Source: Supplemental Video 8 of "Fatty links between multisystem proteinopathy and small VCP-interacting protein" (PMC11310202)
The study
The authors express fluorescently tagged VCP (valosin-containing protein, an AAA+ ATPase mutated in multisystem proteinopathy) and its small co-factor SVIP in cultured cells. They compare wild-type and mutant forms of each, including SVIP with its predicted N-terminal fatty acylation sites changed.

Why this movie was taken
It is the condition with both proteins wild type, in a live-imaging set with a lysosome dye. HEK293T cells were transfected with WT-VCP-GFP (green) and WT-SVIP-mCherry (red), incubated with LysoTracker Deep Red (shown in cyan; stains lysosomes) soon after transfection, and imaged the next day on a Nikon AXR confocal microscope at 60x, at 37 °C and 5% CO2. The movie is a single merged panel of the three channels, so overlapping signals give mixed colours. Not every cell in the field need express both proteins. There are 37 frames; the frame interval and scale are not given, and no clock or scale bar is visible in the frames.

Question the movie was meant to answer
Where in the cell are the two tagged proteins over time, and how does their distribution relate to each other and to the LysoTracker signal?

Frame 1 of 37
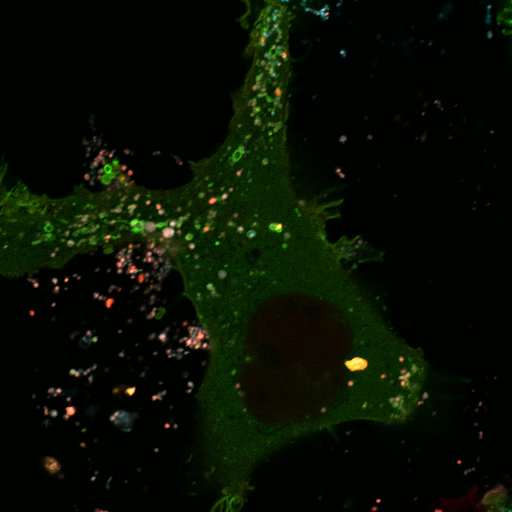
VCP is a hexameric ATPase that pulls ubiquitylated proteins out of membranes and complexes for degradation, and it also supports lysosome upkeep. Co-factors direct it to its work sites. SVIP is a small one that binds VCP and, in other work, attaches to membranes through N-terminal fatty acylation. With both proteins wild type, this movie sets the baseline for where SVIP places VCP and whether those sites are acidic.

In the central cell, VCP-GFP fills the cytosol but is depleted from the nucleus, where a faint SVIP-mCherry signal remains. VCP also outlines ring-shaped vesicles, crowded in the cell's two long extensions, and is enriched along the ruffled, spiky cell edge. Membrane-anchored SVIP probably recruits it there, although SVIP is weak on many rings. In HeLa cells, excess SVIP likewise moved VCP to vacuoles and surface spines, needed its myristoylation site to do so, and was itself missing from the vacuoles (PMC3164199).

Many small puncta carry SVIP-mCherry with LysoTracker and little VCP-GFP. They are probably lysosomes, but acid quenches GFP more than mCherry, and red tags can be cut from their partner and build up in lysosomes (PMC10085801), so neither missing VCP nor intact SVIP is certain there. Beside the nucleus, one compact, irregular body concentrates VCP and SVIP, perhaps an aggregate or clustered membranes. Its LysoTracker-channel signal is small beside its saturated SVIP but about equal to that of an average SVIP punctum, so weak acidity and spill-over cannot be separated. Puncta outside this cell's outline probably belong to neighbours with little cytosolic VCP-GFP, or to debris.

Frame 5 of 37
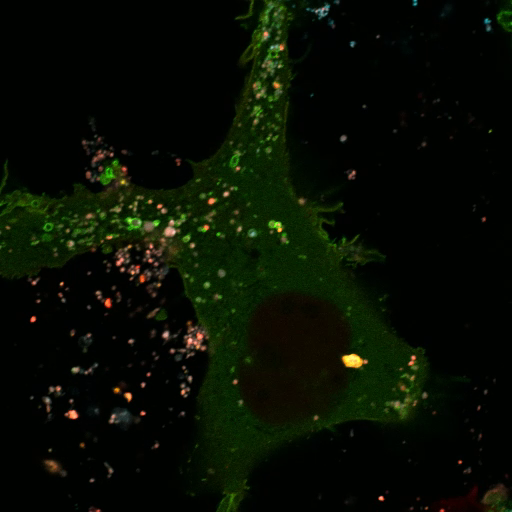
The two proteins keep their separate compartments while the organelles carrying them move. VCP-GFP remains cytosolic, depleted from the nucleus and concentrated on rings, so the pattern looks like a steady state on this timescale. Near the base of the extensions, one VCP-rimmed vesicle holds LysoTracker signal throughout, so at least some VCP-coated membranes probably enclose an acidic lumen. A nearby group of VCP rings keeps a small VCP- and SVIP-rich punctum beside it, which suggests contact or tethering, though not fusion.

SVIP- and LysoTracker-positive puncta rearrange at the cell's blunt tip, probably by motor-driven transport along microtubules. One now touches the juxtanuclear body, but it could have come from another focal plane, and no content transfer is visible. The body shifts slightly against the nuclear edge and changes outline, perhaps by turning, yet stays compact and rich in both proteins. That persistence fits an aggregate or tightly packed membranes, without distinguishing them.

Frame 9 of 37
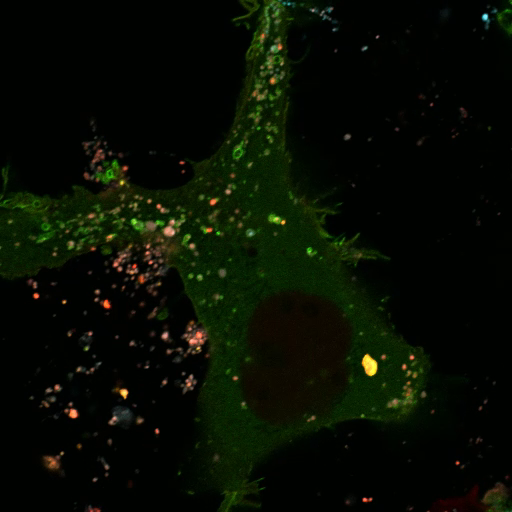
The body rich in VCP and SVIP is not anchored to the nucleus. It moves most of a body length toward the cell's blunt tip while turning from lying across to roughly along the nuclear edge, and cytosol now separates it from the nucleus. It stays in one piece with no obvious loss of VCP (SVIP saturates the display, so SVIP loss could not be seen), and behaves like a cohesive particle. Motors or cytoplasmic flow could move it. This mobility makes a stably anchored aggresome less likely, but does not separate a protein aggregate from packed membranes.

An SVIP- and LysoTracker-positive punctum still touches the body at frame 7 and is clear of it from frame 8. If it is the one seen touching earlier, the contact was transient, with no evident fusion.

Elsewhere, the cell carries a VCP vesicle side by side with another SVIP- and LysoTracker-positive punctum. From beneath the grouped VCP rings at frame 5, the pair moves out, back and out again to the ruffled edge by frames 8–9, which suggests transport by opposing motors and a link between the two compartments. The grouped rings keep their own VCP- and SVIP-rich punctum beside them, which strengthens the case for tethering.

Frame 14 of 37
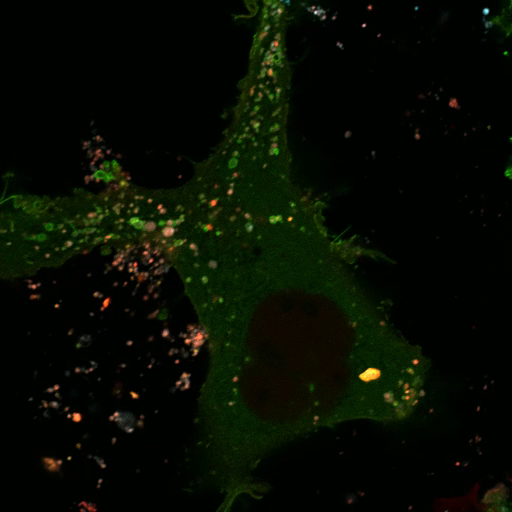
The cell moves the paired VCP vesicle and SVIP- and LysoTracker-positive punctum over a long distance, now in one direction. From beside the ruffled edge, the pair runs near the cell margin to the base of the upper extension, a path of about five lengths of the large body. It starts slowly, is fastest between frames 10 and 12, and slows as it arrives. The directed path suggests motors on microtubules. The two compartments stay in contact throughout, as they did through the earlier reversals, so a physical link, with one perhaps hitchhiking on the other, explains this better than a merely shared track.

The VCP- and SVIP-rich punctum beside the stationary grouped rings now sits slightly apart, which weakens the earlier case for a firm tether.

The body rich in both proteins tumbles without net travel toward the tip and ends lying across again. Its brief shrinkage at frame 13, then recovery, fits turning out of the focal plane and weakens any idea of dissolution. At the tip, VCP surrounds an SVIP- and LysoTracker-positive structure, again suggesting VCP on some acidic organelles.

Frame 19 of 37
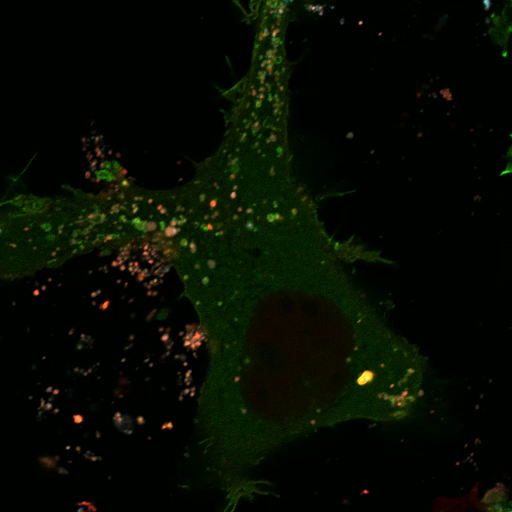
The body rich in VCP and SVIP makes a brief contact with a smaller VCP compartment carrying little SVIP. VCP puncta lie along the lower nuclear margin, and one, probably moved there from this group, appears against the body's nucleus-facing end at frame 18, then is gone from that site by frame 19. It may have merged, but it could equally have detached or left the focal plane, and no content transfer is visible. The body rotates obliquely with little net travel. Its profile halves at frame 18 and partly recovers by frame 19, which fits a change in depth or viewing angle more than loss of material.

At the tip, formerly separate SVIP- and LysoTracker-positive puncta gather into an irregular cluster interspersed with VCP, probably through transport and contact between organelles rather than wholesale fusion.

The VCP- and SVIP-rich punctum beside the grouped rings is lost from view after frame 16, while a dim, blurred spot carrying both proteins lies against the rings by frame 19. If it is the same punctum, it probably left the focal plane rather than dissolving, so its absence says little about tethering. Fine VCP-containing protrusions, probably actin-driven, extend from the upper extension.

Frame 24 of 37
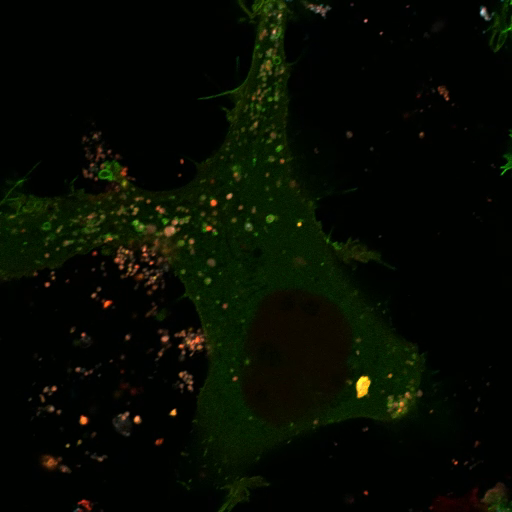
The punctum rich in VCP and SVIP moves away from the grouped VCP rings while passing in and out of focus: it is blurred at frame 20, sharp at frame 21, blurred again, then bright from frame 23 and farther off. Its departure argues against stable tethering. The ring group now looks like one larger VCP-rimmed vesicle as its smaller partner dims; fusion is possible, but so is turning in depth.

The large body that concentrates both proteins swings from oblique to nearly upright and becomes more angular. Its apparent narrowing at frame 20 quickly reverses, so tumbling explains it better than loss of material. A small punctum carrying both VCP and SVIP lies at its nucleus-facing side by frames 23–24, without visible merging.

At the tip, SVIP- and LysoTracker-positive organelles pack into a tighter cluster with VCP among and around them. Individual puncta remain distinct, supporting transport and docking over wholesale fusion. A VCP-rich, SVIP-poor vesicle crosses the cytosol between the body and the tip at frames 21–22, and a similar one sits on the cluster's inner side at frame 23. If it is the same, such carriers visit both places.

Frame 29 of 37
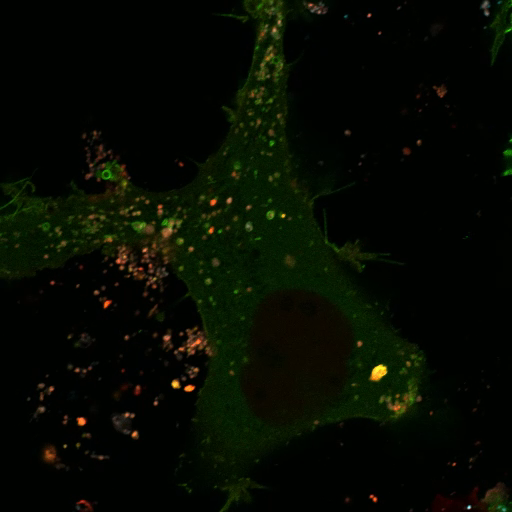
The body rich in VCP and SVIP resumes travelling, pausing through frame 25 and then shifting about one body length away from the nucleus before slowing. It turns from upright to oblique and shows a tapered end, without obvious loss of VCP. Intermittent motor pulling or cytoplasmic flow could explain this, so it remains a mobile, cohesive particle.

At the tip, SVIP- and LysoTracker-positive organelles rearrange from a compact clump into a curved band but stay grouped, with VCP-rich structures extending along the margin. Individual puncta remain resolvable, which fits docking rather than fusion.

A larger SVIP-containing vesicle with weaker VCP and LysoTracker signal comes into view between the nucleus and the extensions. It is faint at frame 24, brightest at frames 26–28, then dims, as if drifting through the focal plane.

The small VCP- and SVIP-rich punctum comes back toward the VCP ring, so its earlier departure was only an excursion. Repeated approach suggests loose confinement or a shared track, not a firm tether.

Beyond this cell's outline, two compact SVIP-rich particles that also carry VCP meet, separate and move toward its edge. They resemble small versions of the body and suggest a dimly labelled living neighbour rather than debris.

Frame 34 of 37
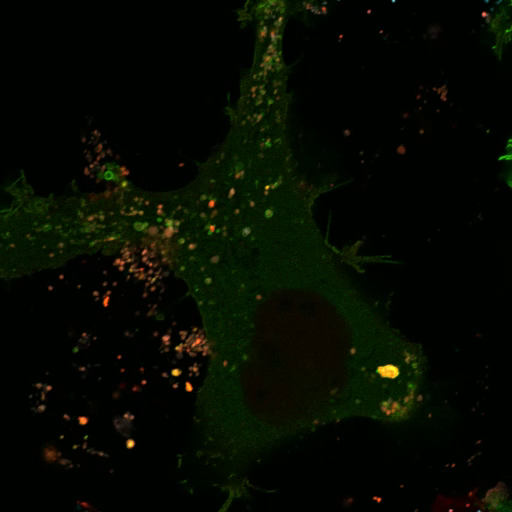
The body rich in VCP and SVIP creeps about half its length farther toward the tip while swinging from oblique to lying across the cell. Its profile broadens and its tapered end becomes blunt, which turning or a shift in depth explains more simply than growth. From frame 30, a small VCP-rich, SVIP-poor spot sits on its lower side, and this spot shifts to the nucleus-facing end by frames 33–34 as the body turns. Riding round with the body suggests a docked compartment or a VCP-rich patch of its own surface rather than a passing contact; merging is not evident.

The small VCP- and SVIP-rich punctum leaves the side of the VCP ring and moves toward the upper extension, with an SVIP-rich, VCP-poor punctum close behind it through frames 31–34. The ring stays behind, so they are separable, probably sharing a route.

The larger, dim SVIP-containing vesicle between the nucleus and the extensions vanishes after frame 30. It had entered view gradually, so leaving focus is the likeliest reason, though collapse cannot be excluded. At the tip, SVIP- and LysoTracker-positive puncta stay clustered but individually distinct, and a few lie along the margin by frame 34, again favouring docking.

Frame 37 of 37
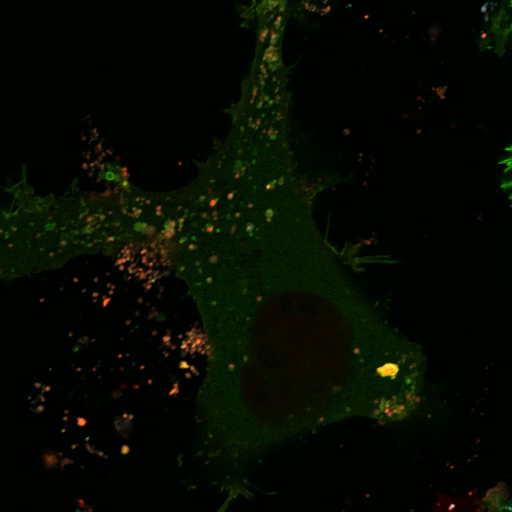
The body rich in VCP and SVIP stops travelling and only rocks, tilting at frame 36 and tilting back by frame 37, with no evident loss of VCP. The VCP-rich spot at its nucleus-facing end is faint at frame 35 and gone by frame 36, while two small VCP-bearing bumps sit along its lower side at frame 37. A small punctum lies just below it at frame 36, so one bump may be newly docked, though the rocking could also bring VCP on the body's own surface into view.

At the tip, SVIP- and LysoTracker-positive puncta stay in their cluster but lie more loosely, still as individuals, which favours docking over fusion. An SVIP-positive punctum, probably the one that had trailed the VCP- and SVIP-rich punctum, is back at the VCP ring at frame 35 and shifts around it. The VCP- and SVIP-rich punctum stays away beside another small VCP compartment, so both have changing partners.

Overall, wild-type VCP and SVIP overlap most strongly in a mobile body whose acidity this panel cannot settle. Elsewhere, cytosolic VCP, VCP-coated vesicles and SVIP-positive acidic organelles remain partly distinct populations that repeatedly meet. LysoTracker on SVIP puncta has halved since the start, mostly through bleaching or dye loss.

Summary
VCP is an ATPase that extracts ubiquitylated proteins, and its co-factors direct it to its work sites. In other work, SVIP binds VCP and attaches to membranes through fatty acylation. Throughout the movie, VCP fills the cytosol, stays low in the nucleus, and marks rings and the ruffled edge. SVIP is stronger on small puncta, many of them LysoTracker-positive.

One compact body holds much of both proteins. It leaves the nuclear edge by frame 9, turns with little net travel through frames 14–24, then moves toward the blunt tip through frame 34 and rocks in place to frame 37. It stays in one piece. Small VCP-bearing compartments touch or lie beside it around frames 18 and 23–24, a VCP-rich spot rides on it from frame 30 to about 35, and new bumps appear at frame 37. At the tip, SVIP-positive organelles gather into a cluster (frames 17–24) that changes shape and loosens slightly but persists, with its puncta distinct, which fits docking. Between frames 5 and 14, a VCP vesicle and an SVIP- and LysoTracker-positive punctum travel in contact, first back and forth, then along the cell margin, probably on microtubules.

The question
The movie answers this partly. VCP is mainly cytosolic and on rings, whereas SVIP is mainly on puncta, so the two overlap only in part. Their strongest overlap is the mobile body. Its LysoTracker-channel signal is small beside its saturated SVIP, yet about equal to that of an average SVIP punctum in frame 1, so it cannot be called acidic or non-acidic. Many SVIP puncta carry LysoTracker, most clearly in frame 1. VCP lies around or among some of these organelles, especially at the tip (frames 14–29), and a few VCP rings enclose LysoTracker signal. The merged panel cannot quantify overlap, and acid may hide GFP inside lysosomes. This movie alone cannot show that SVIP recruits VCP. In the companion movie with SVIP lacking its myristoylation glycine (Supplemental Video 9), however, VCP is diffuse and lacks such rings, matching fixed HeLa cells, where SVIP moves VCP to vacuoles and surface spines only with that site intact (PMC3164199).

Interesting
1. The body stays compact while it tumbles, travels and meets VCP compartments. Smaller particles carrying both proteins move in a dim neighbour (frames 23–37), so it may not be unique. It could be a protein condensate, an aggregate or packed membranes. Its cohesion is clear, but its nature is not. FRAP, correlative electron microscopy, and ubiquitin, p62 and LAMP1 staining would test this, and nocodazole would test microtubule transport.

2. SVIP puncta look mixed with LysoTracker in frame 1 but more purely SVIP-like by frame 37. LysoTracker on them halves while SVIP falls about 8%, so bleaching or dye loss probably dominates. The mCherry channel may also gain signal from the dye: on LysoTracker puncta in the low-VCP neighbours beside the upper extension it roughly doubles. In Video 9 it more than triples in cells without evident tagged protein, while LysoTracker changes little. Light can convert some far-red dyes to shorter-wavelength forms (PMC11543600), though I found no such test of LysoTracker Deep Red; spread of tagged protein or rising lysosomal pH could also contribute. Some SVIP signal on lysosomes may thus not be SVIP. Dye-only cells, SVIP cells without dye, reduced illumination and a ratiometric pH probe would separate these.

3. VCP is low in the nucleus, although other work finds it there as well as in the cytosol (PMC3164199). Video 9 shows the same depletion with SVIP that cannot be myristoylated, so membrane anchoring by SVIP is not needed. The tag or expression level is the likelier cause, though SVIP binding in the cytosol remains possible. VCP-GFP alone, SVIP that cannot bind VCP, and endogenous VCP staining would test it.

